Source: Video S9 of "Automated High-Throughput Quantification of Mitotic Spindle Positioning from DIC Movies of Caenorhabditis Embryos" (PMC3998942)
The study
The authors film early nematode embryos by simple DIC microscopy, without fluorescent markers, and write an ImageJ macro (ACT) that follows the two centrosomes (spindle poles) by searching for smooth, low-granularity circles. They compare it with tracking by hand.

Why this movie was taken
It is a raw input movie for the macro, with no tracking overlay. One panel shows a one-cell embryo, anterior to the left; part of a neighbouring object is visible at lower left. Species, strain and treatment are not stated for this file; the study used C. elegans, C. briggsae and C. species 10, including wild-type, mutant, transgenic and RNAi embryos. There is no marker: yolk granules make the cytoplasm look grainy, and nuclei, spindle and spindle poles, which lack granules, look smooth. Methods give one image per 0.5 s, 100× objective, usually 23°C; the printed clock runs from 0 to 415 s. Methods give 0.129 µm/pixel, but it is unsure that this holds for this file.

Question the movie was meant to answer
Where are the two spindle poles in each frame, and how clearly can they be told from their surroundings?

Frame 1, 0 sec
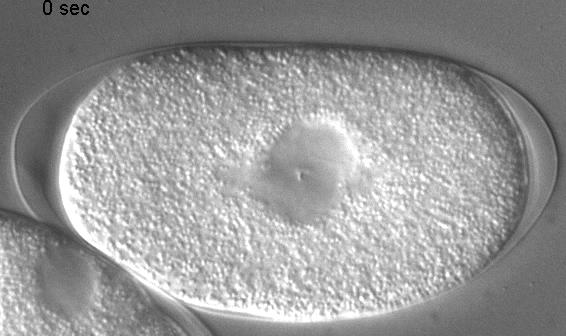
The one-cell embryo is late in its first mitotic prophase, with its two pronuclei, one from the egg and one from the sperm, pressed together near the cell centre, at or just posterior of mid-cell. They form one smooth double-lobed body because nuclei exclude the yolk granules that roughen the cytoplasm. Two fainter granule-poor patches flank it on the anterior and posterior sides. These are probably the centrosomes, whose dense microtubule asters keep yolk out; if so, the complex has already rotated onto the long axis, though whether it has finished centring cannot be judged from one moment. The still well-bounded pronuclei suggest that their envelopes have not fully broken down. The small refractile dot between the lobes I cannot identify; it may lie at the junction of the two envelopes.

In C. elegans, sperm-derived centrosomes build the spindle, and PAR polarity gives the posterior cortex more active force generators (GPR-1/2, LIN-5, dynein). These pull on astral microtubules, shift the spindle posteriorly and rock its poles in anaphase, so the cell divides into a larger AB and a smaller P1. The recording will test whether both poles can be followed through these movements from texture alone. For now they are poorly separated from the pronuclei and surrounding yolk, and no spindle is visible yet.

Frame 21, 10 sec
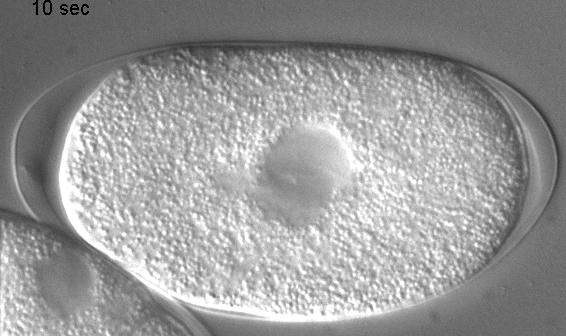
The embryo is still in late prophase: the two pronuclei stay pressed together near the cell centre, and no spindle has formed. Their smooth interiors still exclude yolk, so there is no clear sign that the nuclear envelopes have broken down. The lower pronucleus looks smaller and more ragged at 10 s, but it faded in the same way near 5 s and recovered a second later, so a shift in focus explains this better than disassembly. The junctional speck, briefly a short row at 2-4 s, also dims and returns; it could be material trapped between the envelopes.

The granule-poor patches persist on either side, which supports the idea that they are centrosomes already lying along the long axis. Both are clearest near 4 s, while at 10 s the posterior one is hard to tell from the surrounding yolk. The poles probably sit in place while their visibility changes with depth, and neither shows a sustained move toward the cortex.

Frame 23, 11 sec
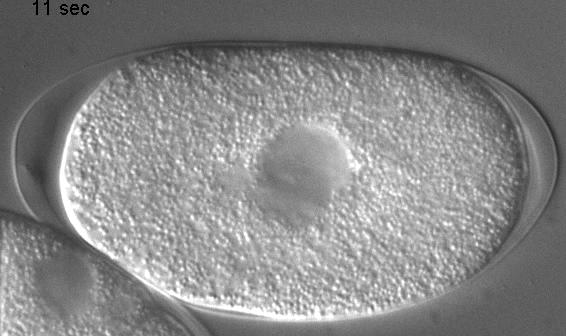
The embryo stays in late prophase over this second, with no visible step toward a spindle. The paired pronuclei keep their place and still exclude yolk. The upper one remains sharply bounded, while the lower one still has the ragged edge it showed at 10 s. Since the whole field, including the fluid outside the eggshell, also darkens, the duller nuclear interiors reflect illumination rather than a change in nuclear content. The speck at the junction is now only a faint streak, within its earlier flicker.

The granule-poor patch on the anterior side, the probable anterior centrosome, is still just discernible and has not moved away from the pronuclei; its posterior partner remains hard to separate from the yolk. One second is short for nuclear envelope breakdown, so this stillness tells us only that no abrupt pole movement is under way.

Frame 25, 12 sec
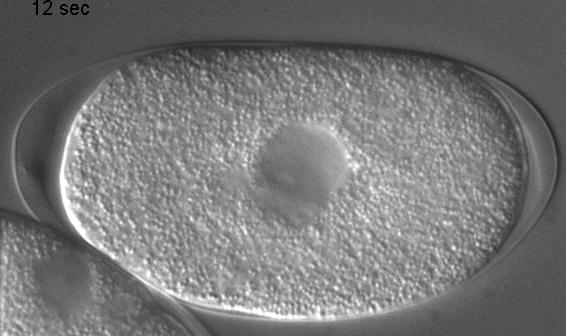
The embryo remains in late prophase, and nothing in this second goes beyond the flicker seen before. The upper pronucleus keeps its size, place and smooth rounded edge, so its interior still excludes yolk. The lower one is still ragged where it meets the cytoplasm. The crease between the two is a little harder to see, and the streak at their junction is still faint. Loss of the envelopes between the pronuclei could blur that line, but so could a small focus change. Focus is the safer reading, because the granule pattern also changes across the whole cytoplasm and the outer nuclear boundary has not given way to yolk.

The probable anterior centrosome is now barely distinguishable as a granule-poor patch beside the pronuclei, and I cannot place the posterior one with confidence. Neither shows a displacement, so there is no evidence yet of cortical pulling on a spindle.

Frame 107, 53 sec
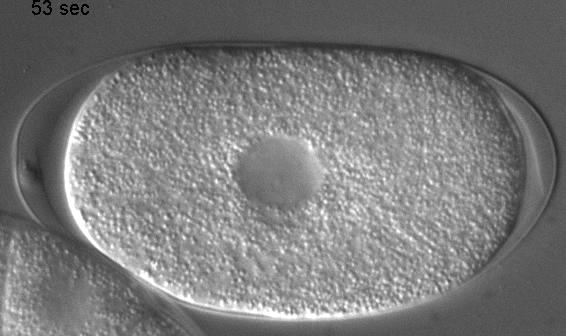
The joined pronuclei are still being carried through the cytoplasm: the complex moves steadily toward the anterior, by about a quarter of a nuclear diameter in 41 s, while the cell outline barely shifts. It ends slightly anterior of mid-cell, so centring was still under way at the start. In C. elegans, dynein pulling on astral microtubules drives such centration, and C. briggsae overshoots anteriorly in prophase [PMC5794175]; that may apply here, but the species is unknown.

At 19 s both pronuclei were crisp and a granule-poor centrosomal patch flanked each side of their junction, which supports the long-axis alignment and confirms that the earlier ragged edge was reversible. From about 40 s the lower pronucleus faded to a small yolk-poor remnant, while the upper stayed round and sharply bounded. The complex has probably tilted or left focus, though unequal envelope breakdown is not excluded. Neither centrosome can be located confidently now, and no spindle is visible.

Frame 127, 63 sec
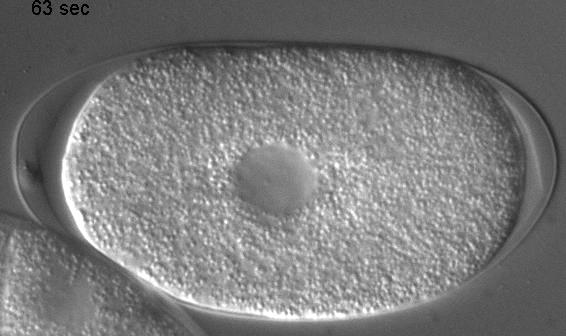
The pronuclear pair is still in late prophase and is probably rolling about the long axis. The visible pronucleus shifts sideways by a little under a tenth of its diameter, toward where its partner lay, and comes to sit near the cell's midline, while its anterior drift is now only slight. The partner's remnant shrinks to a thin granule-poor rim. A roll that stacks the two pronuclei in depth would explain both changes, and this makes unequal envelope breakdown less likely, though a focus change could also hide the partner. The visible pronucleus still has a yolk-free interior and a clear boundary, so its envelope gives no sign of breaking down.

Between about 58 and 62 s its posterior margin shows a small smooth point, which is blunter again at 63 s. This could be the posterior centrosome at the envelope, briefly in focus. Granules posterior to the nucleus lie in faint oblique rows, perhaps ordered by astral microtubules. Neither pole is separate enough to track, and there is still no spindle.

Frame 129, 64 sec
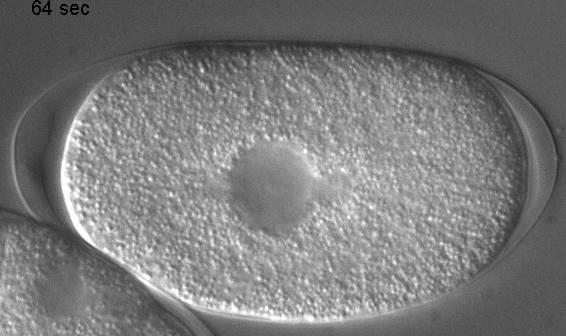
The embryo is still in late prophase, and both centrosomes now flank the pronuclear complex close to the cell's long axis. They appear as granule-poor patches against its anterior and posterior margins, the posterior one clearer, where dense microtubule asters probably exclude yolk. Their sudden appearance is a change of focus rather than movement or growth, because the granule pattern and the neighbouring object's smooth area change too.

The nuclear profile is larger, slightly elongated across the cell, and has absorbed the partner's thin rim without a visible seam. Since centrosomes usually sit near the junction between pronuclei, seeing both beside a single profile fits a pair stacked at least partly in depth. This modestly supports the roll, although some of the sideways shift I attributed to it may have come from focus. Yolk still stays outside a mostly distinct boundary, so envelope breakdown is not evident, and no spindle is visible. The poles can be located by texture here, but their soft edges merge with the nucleus and the yolk.

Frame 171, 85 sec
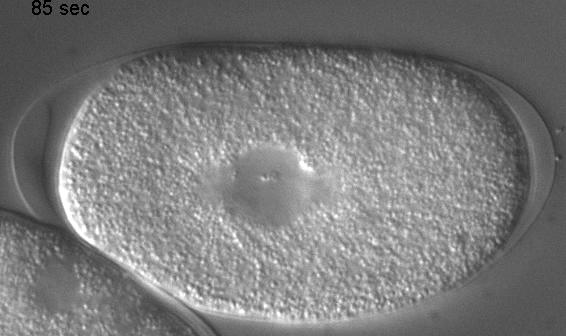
The pronuclear complex is changing shape, probably as its envelopes begin to weaken before spindle assembly. Its round profile becomes more angular, with blunt points toward both poles by 78 s, and by 85 s it is about a sixth shorter across the cell as yolk closes in on one side. In C. elegans, envelope breakdown starts near the centrosomes, where microtubules can indent and tear the membrane. Continued rolling or a different focal depth could also shrink the profile, so I would call this suspected breakdown.

A faint speck inside the profile from about 71 s resolves into a small cluster by 85 s, consistent with material trapped between overlapping pronuclei and seen through them, though a nuclear origin is possible. Both centrosomes stand out again at 85 s, their smooth zones merging with the nuclear area. That late clarity is largely focus: they show no net movement toward the cortex, and no spindle can be distinguished yet.

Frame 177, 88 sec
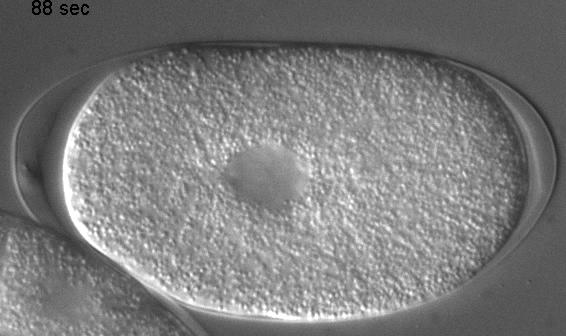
The embryo has not advanced visibly in these three seconds. The plane of focus has moved to a different depth, probably into just one of the stacked pronuclei. By 86 s both centrosomes and the internal cluster vanish together, and the nuclear profile becomes about a quarter shorter across the cell. A small body between the anterior cell surface and the eggshell, probably a polar body, also comes back into view; it was last visible at 47-63 s, when only one round pronucleus was in focus and the poles could not be found, so the focus has probably returned toward that depth. Centrosomes and cluster disappearing together suggests they share a depth near the pronuclear junction, which strengthens the stacked arrangement and the idea that the cluster is trapped between the envelopes.

The remaining pronucleus still excludes yolk, but its outline is angular, with a blunt anterior point clearest at 87 s. That fits an envelope being deformed by microtubules, without showing breakdown; the shortening I noted at 85 s is weak evidence, since depth alone changes the profile this much. Oblique granule rows persist posteriorly, perhaps following astral microtubules. Neither pole can be tracked at this depth.

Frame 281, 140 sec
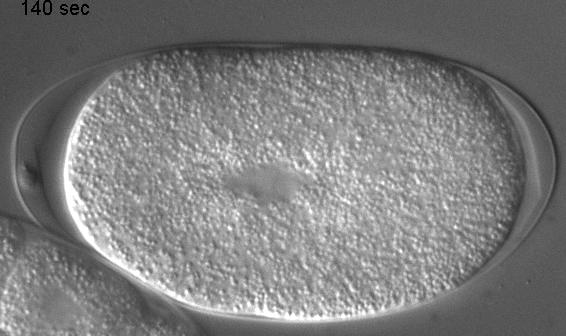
The embryo is probably going through nuclear envelope breakdown and starting to build its spindle. The sharpest change comes at 101-106 s, when the round nuclear profile flattens by a fifth to a quarter across the cell within about 5 s and becomes a lens pointed toward both poles. The two centrosomal zones stay in view at the same spacing throughout, so a change of depth is unlikely and a sudden loss of the envelopes' stiffness or of their contents is the better reading. By 140 s the profile is about 40% narrower than at 88 s but roughly as long, with a ragged margin where yolk encroaches, as if microtubules from the two centrosomes are taking over the cleared space. In C. elegans, permeabilization starts near the centrosomes and envelope remnants persist around the spindle until anaphase [PMC10355831], which would fit this stepwise loss of outline. Focus still shifts in between, and chromosomes cannot be distinguished.

At 106 s a granule-poor centrosomal zone sits at each tip, so the forming spindle lies close to the long axis. By 140 s both zones blend into the yolk again, making the poles hard to track. The smooth area stays slightly anterior of mid-cell, showing no posterior displacement or rocking yet.

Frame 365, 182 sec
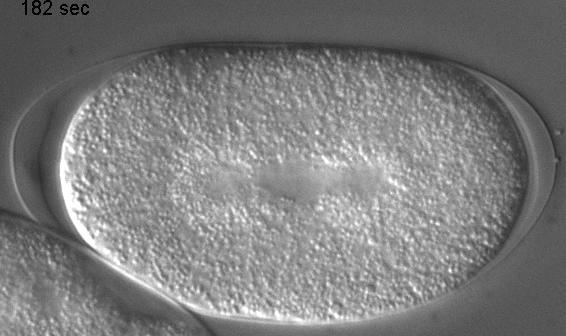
The embryo now has a bipolar spindle, and it is moving that spindle toward the posterior. By 168 s a granule-poor pole flanks each side of the smooth central region, close to the long axis. That central region then moves with the poles, having crept posteriorly earlier, and by 182 s it has gone from slightly anterior to about mid-cell, roughly 5% of cell length overall.

From 168 to 182 s both poles shift posteriorly with little change in separation, so this is translation rather than anaphase elongation. It fits a net posterior pull on astral microtubules, probably in metaphase, although no chromosome plate can be resolved. Rocking has not begun. Yolk is drawn into streaks beside the posterior pole, as an aster could do.

The poles' appearance partly reflects focus, since the probable polar body fades meanwhile. The central region also widens again, so depth contributed to the narrowing I noted at 140 s. By 182 s the posterior pole is easier to track than the faint anterior one.

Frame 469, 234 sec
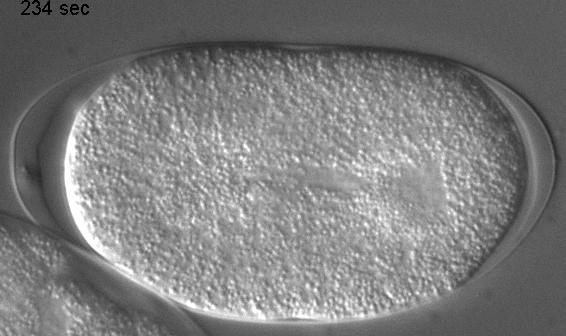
The embryo has entered anaphase, and its spindle elongates while the posterior pole rocks across the cell. The posterior centrosome moves toward its cortex while the anterior one stays nearly in place until at least 200 s, so the earlier translation has given way to pole separation. Rocking starts during this elongation: the posterior pole drifts to one side by 196 s, swings to the other by 206 s, returns by 216 s, swings back by 227 s and reaches the midline again by 234 s. Each full cycle takes about 21 s, and the swings grow from about 9% to 14% of cell width from side to side. Alternating dynein-driven cortical pulls on its astral microtubules are the likely cause, gaining strength as anaphase proceeds.

By 234 s that pole has advanced about an eighth of cell length since 182 s. Its smooth zone has grown broad and straight-edged, as C. elegans posterior centrosomes do when cortical forces flatten them. The central spindle thins to a narrow strip, probably the midzone between separating chromosomes, which remain unresolved. The posterior pole is now easy to track, but the anterior one is lost in yolk after about 208 s, so its rocking cannot be judged. No definite furrow has formed.

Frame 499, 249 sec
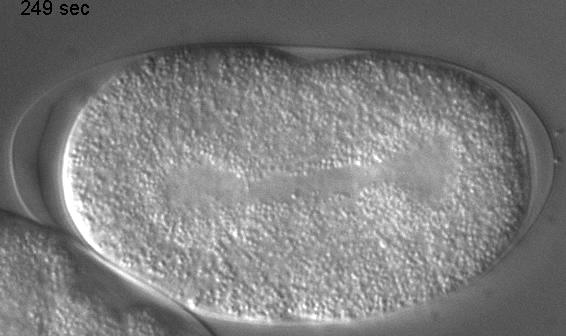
The embryo is in late anaphase, and cytokinesis is starting. By 249 s the cell surface folds inward on one side, slightly posterior of mid-cell and level with the spindle's midpoint, where midzone and astral signals are expected to activate RhoA and actomyosin contraction. The other side shows no clear fold; one-sided furrow ingression is usual in C. elegans.

The posterior pole swings to one side around 236-239 s, then crosses to the other by 249 s, so the rocking continues. The anterior pole reappears at 244 s because focus changed, and by 249 s it has moved the opposite way by at least as much as the posterior pole does in the same seconds, about 6-7% of cell width. Both poles therefore rock, out of step, and the spindle tilts about its middle. The poles are now about half a cell length apart, the posterior one closer to its cortex, as an unequal division requires. Both broad, yolk-free centrosomal zones are trackable, joined by a smooth midzone. This strip is wider than at 234 s, so depth contributed to the thinning I reported then. Chromosomes remain unresolved.

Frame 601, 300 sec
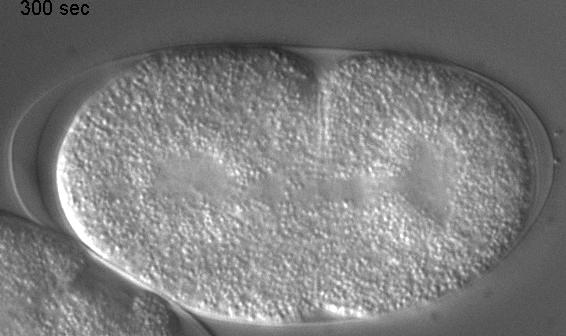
The embryo is dividing, with the contractile ring closing mainly from one side while spindle rocking dies down. The leading furrow deepens from a shallow fold to roughly 40% of cell width. Its V-shaped mouth narrows by 274 s, and a thin double line then extends inward, so the future AB and P1 membranes are now apposed. A shallow fold appears opposite by 258 s but barely deepens. In C. elegans, such eccentric ingression depends on anillin and septins, which may apply here. The furrow lies slightly posterior of mid-cell, so AB should be larger.

The posterior pole settles near the midline by 258 s and then moves little, and pole separation stays near half a cell length, so elongation has largely ended. By 300 s its smooth zone is broadened across the cell, probably because cortical pulls are stretching the aging centrosome. Yolk interrupts the midzone, leaving smooth patches that could be spindle remnants; reforming nuclei are not identifiable. Both poles remain trackable, though the posterior one is no longer circular.

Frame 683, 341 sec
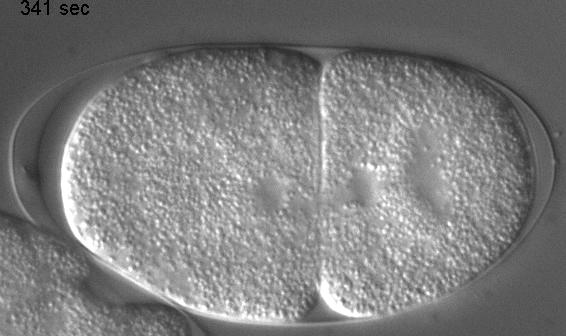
The embryo is completing its first cleavage, and the two daughters are probably leaving mitosis. The leading furrow reaches the midzone by about 328 s, and the opposite fold finally deepens into a notch. By 341 s a boundary spans nearly the whole cell, faint beyond the midzone, so AB and P1 are almost separated, though ring closure and abscission cannot be confirmed. AB takes about 55% of the length, as expected from the posteriorly shifted spindle.

The two smooth patches I called possible spindle remnants at 300 s become compact and keep their spacing on either side of the boundary. They are probably the reforming daughter nuclei. A thin granule-poor bridge between them fits midzone microtubules gathered by the ring.

The anterior centrosomal zone shrinks, then disappears by 334 s, while the posterior one narrows into a crescent across P1. Pericentriolar disassembly as mitosis ends could explain both, but differing depth may hide the anterior pole. Only the posterior pole remains trackable, and no longer as a circle.

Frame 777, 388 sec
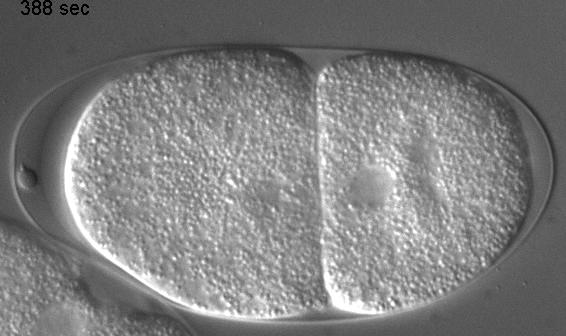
The two daughters are rebuilding interphase nuclei, and cleavage looks complete. The smooth patches beside the boundary become round, sharply edged bodies and grow steadily, P1's widening by about half by 388 s. This confirms that they are reforming nuclei: sealed envelopes probably import protein and swell as chromatin decondenses. AB's nucleus grows too until 380 s, then fades at 388 s as focus drifts; the same drift brings the probable polar body back into view from about 380 s.

The AB-P1 boundary becomes continuous, and the granule-poor bridge is no longer distinguishable, as expected if midzone microtubules are lost or compacted; abscission itself cannot be seen. The open notch on the later-furrowing side narrows as the daughters press together. AB's anterior surface also makes one brief excursion, advancing toward the eggshell by 2-3% of AB's length around 374 s and withdrawing by 386 s, probably a pulse of its actomyosin cortex.

P1's centrosomal crescent thins to a broken streak across the cell. In C. elegans, the posterior centrosome flattens in telophase under microtubule pulling forces, which tear the pericentriolar material apart [PMC13643532]. That fits here, though focus may exaggerate its final faintness. AB's centrosome remains undetectable, so neither pole is now a circular target for texture tracking.

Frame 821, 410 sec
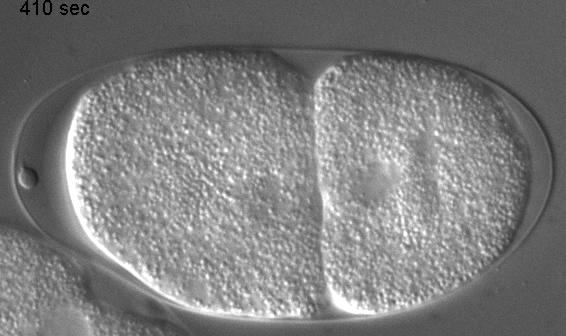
The AB cell is changing shape after cleavage, probably as its actomyosin cortex contracts and relaxes unevenly. AB's anterior surface pushes toward the eggshell by about 3% of its length around 399-402 s, then withdraws to its starting position by 410 s, leaving a blunt corner on one anterior shoulder. On that same side of the embryo the notch between AB and P1 reopens into a wider V, while the opposite notch, enlarged near 396-402 s, narrows again. In C. elegans, early blastomeres show such cortical flows and ruffling, though a roll of the cell within the eggshell could contribute. The continuous AB-P1 boundary fits completed cleavage, so I read the reopening as reshaping rather than furrow regression.

P1's nucleus shows no clear further growth, and its softer edge is probably focus; AB's nucleus remains faint. P1's centrosomal remnant is straighter and narrower, lying across the cell, which fits continued pericentriolar dispersal. Duplicated centrosomes cannot be distinguished, so neither daughter offers a circular target.

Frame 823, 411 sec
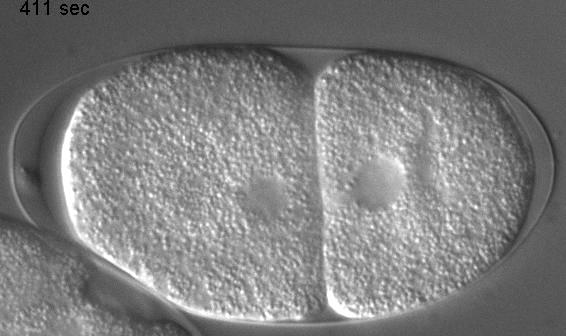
The daughters are both in early interphase, each with a nucleus that excludes yolk. P1's nucleus is now round with a crisp edge, and AB's returns as a smaller, paler disc near the shared boundary. A focus change revealed them rather than one second of growth, since the probable polar body blurs at the same moment. This supports my reading that AB's nucleus had only left the focal plane since 388 s; its smaller profile may be an off-centre slice, so the two sizes cannot be compared.

AB's anterior edge also sits 1-2% of AB's length further out. Because this jump coincides with the refocusing, it may be a depth effect. The advance and withdrawal between 396 and 410 s were different: they ran smoothly while the polar body stayed equally sharp, so cortical reshaping or a slight roll remains the better explanation for them. The AB-P1 notch stays open despite the refocusing, so its widening is better supported as reshaping.

P1's centrosomal remnant is a thin, wavy granule-poor streak across the cell, consistent with stretched, dispersing pericentriolar material and still not a circular target.

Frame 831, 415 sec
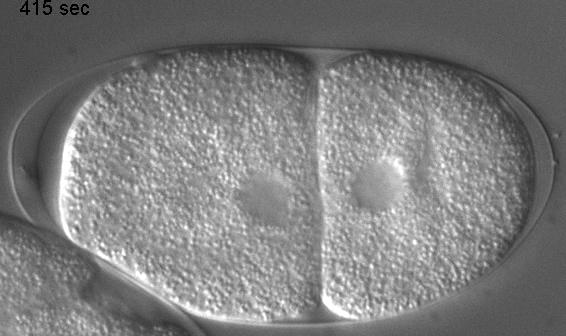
The embryo ends the recording as two early-interphase daughters whose surfaces are still adjusting. AB's nucleus widens by about a quarter within 4 s, until it nearly matches P1's, which stays the same size. That is too fast for growth by nuclear import, and specks on the eggshell sharpen meanwhile, so focus has moved toward its middle. This supports my off-centre slice reading.

AB's anterior bulge shifts toward the side facing the neighbouring object, while the opposite shoulder flattens. The notch at the end of the AB-P1 boundary where the leading furrow began narrows over the same seconds, so its earlier widening, which had built up over about 20 s at steady focus, was transient. Uneven cortical contraction probably contributes, but a slight roll or the refocusing could too.

P1's centrosomal remnant is now a faint, thin streak across the cell, consistent with dispersing pericentriolar material. No new centrosome pair is distinguishable, so neither daughter offers a smooth circle to track; texture marked both poles best from late anaphase into early cytokinesis.

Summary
The embryo positions a microtubule spindle off-centre so that one division yields unequal daughters. At 0 s it was in late prophase, with two pronuclei pressed together. Over the first minute the pair moved anteriorly, slightly past mid-cell, and probably rolled about the long axis. At 101-106 s the nuclear profile collapsed within about 5 s into a lens pointed toward both poles, and it lost its clear margin by 140 s, so envelope breakdown and spindle assembly probably fell in this interval. A bipolar spindle was evident by 168 s and moved posteriorly until 182 s. The poles then separated to about half a cell length by 249 s. Meanwhile the posterior pole rocked with a period near 21 s and growing swings, and the anterior pole swung the opposite way when it could be seen; rocking of the posterior pole died down by about 260 s. Dynein-driven cortical pulling, stronger posteriorly, is the explanation known from C. elegans; this movie shows only the motion. Furrowing began near 249 s, mainly from one side, and a boundary nearly spanned the cell by 341 s. AB took about 55% of its length. Round daughter nuclei had formed by 388 s and persisted to 415 s, while AB's anterior surface pulsed outward near 374 and 400 s.

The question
The movie answers it partly. In prophase the probable poles flank the pronuclei close to the long axis, but they are faint and come and go with focus (seen at 0, 19, 64, 85 and 106 s, largely lost at 63 and 140 s). From 168 s they lie at the spindle ends. The posterior pole can be followed from about 182 s and stands out best from about 248 s, as a broad yolk-free zone that is still nearly round until about 275 s. The anterior pole is clear at about 186-200 s, lost after 208 s, back at 244 s and gone by 334 s. By 341 s the posterior pole is a crescent, and by 415 s a thin streak. The authors' tracked version of this movie shows what the gap costs: while the anterior pole was out of view the macro's anterior marker slid to the anterior cortex and did not return when the pole reappeared, whereas the posterior marker kept following the rocking. Not every frame gives both positions.

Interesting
1. The pronuclear pair went past mid-cell anteriorly in prophase, and the spindle later moved back. Anterior cortical pulling may exceed posterior pulling before mitosis. C. briggsae shows such overcentration [PMC5794175], but an overshoot alone does not identify the species. The movement is fairly certain, its cause and the species are not. Genotyping, GPR depletion and cortical laser cuts would test it.

2. The posterior centrosome widened across P1 and thinned to a streak (300-415 s), while the anterior one faded within about 8 s without spreading. In C. elegans telophase the anterior centrosome stays spherical and the posterior one is flattened by microtubule pulling [PMC13643532], so the asymmetry is expected. I am confident of the posterior change but less so of the anterior one, since depth may hide that pole. Three-dimensional imaging of SPD-5, with and without GPR-1/2, would decide, using a tag that does not itself block the flattening, as some do.

3. The furrow advanced mainly from one side (249-328 s), the opposite fold deepening late. Anillin and septins are needed for such one-sided closure in C. elegans [PMC12013513], or the spindle may lie off-axis. One-sidedness in this plane is clear. End-on imaging of labelled myosin after anillin depletion would test the cause.

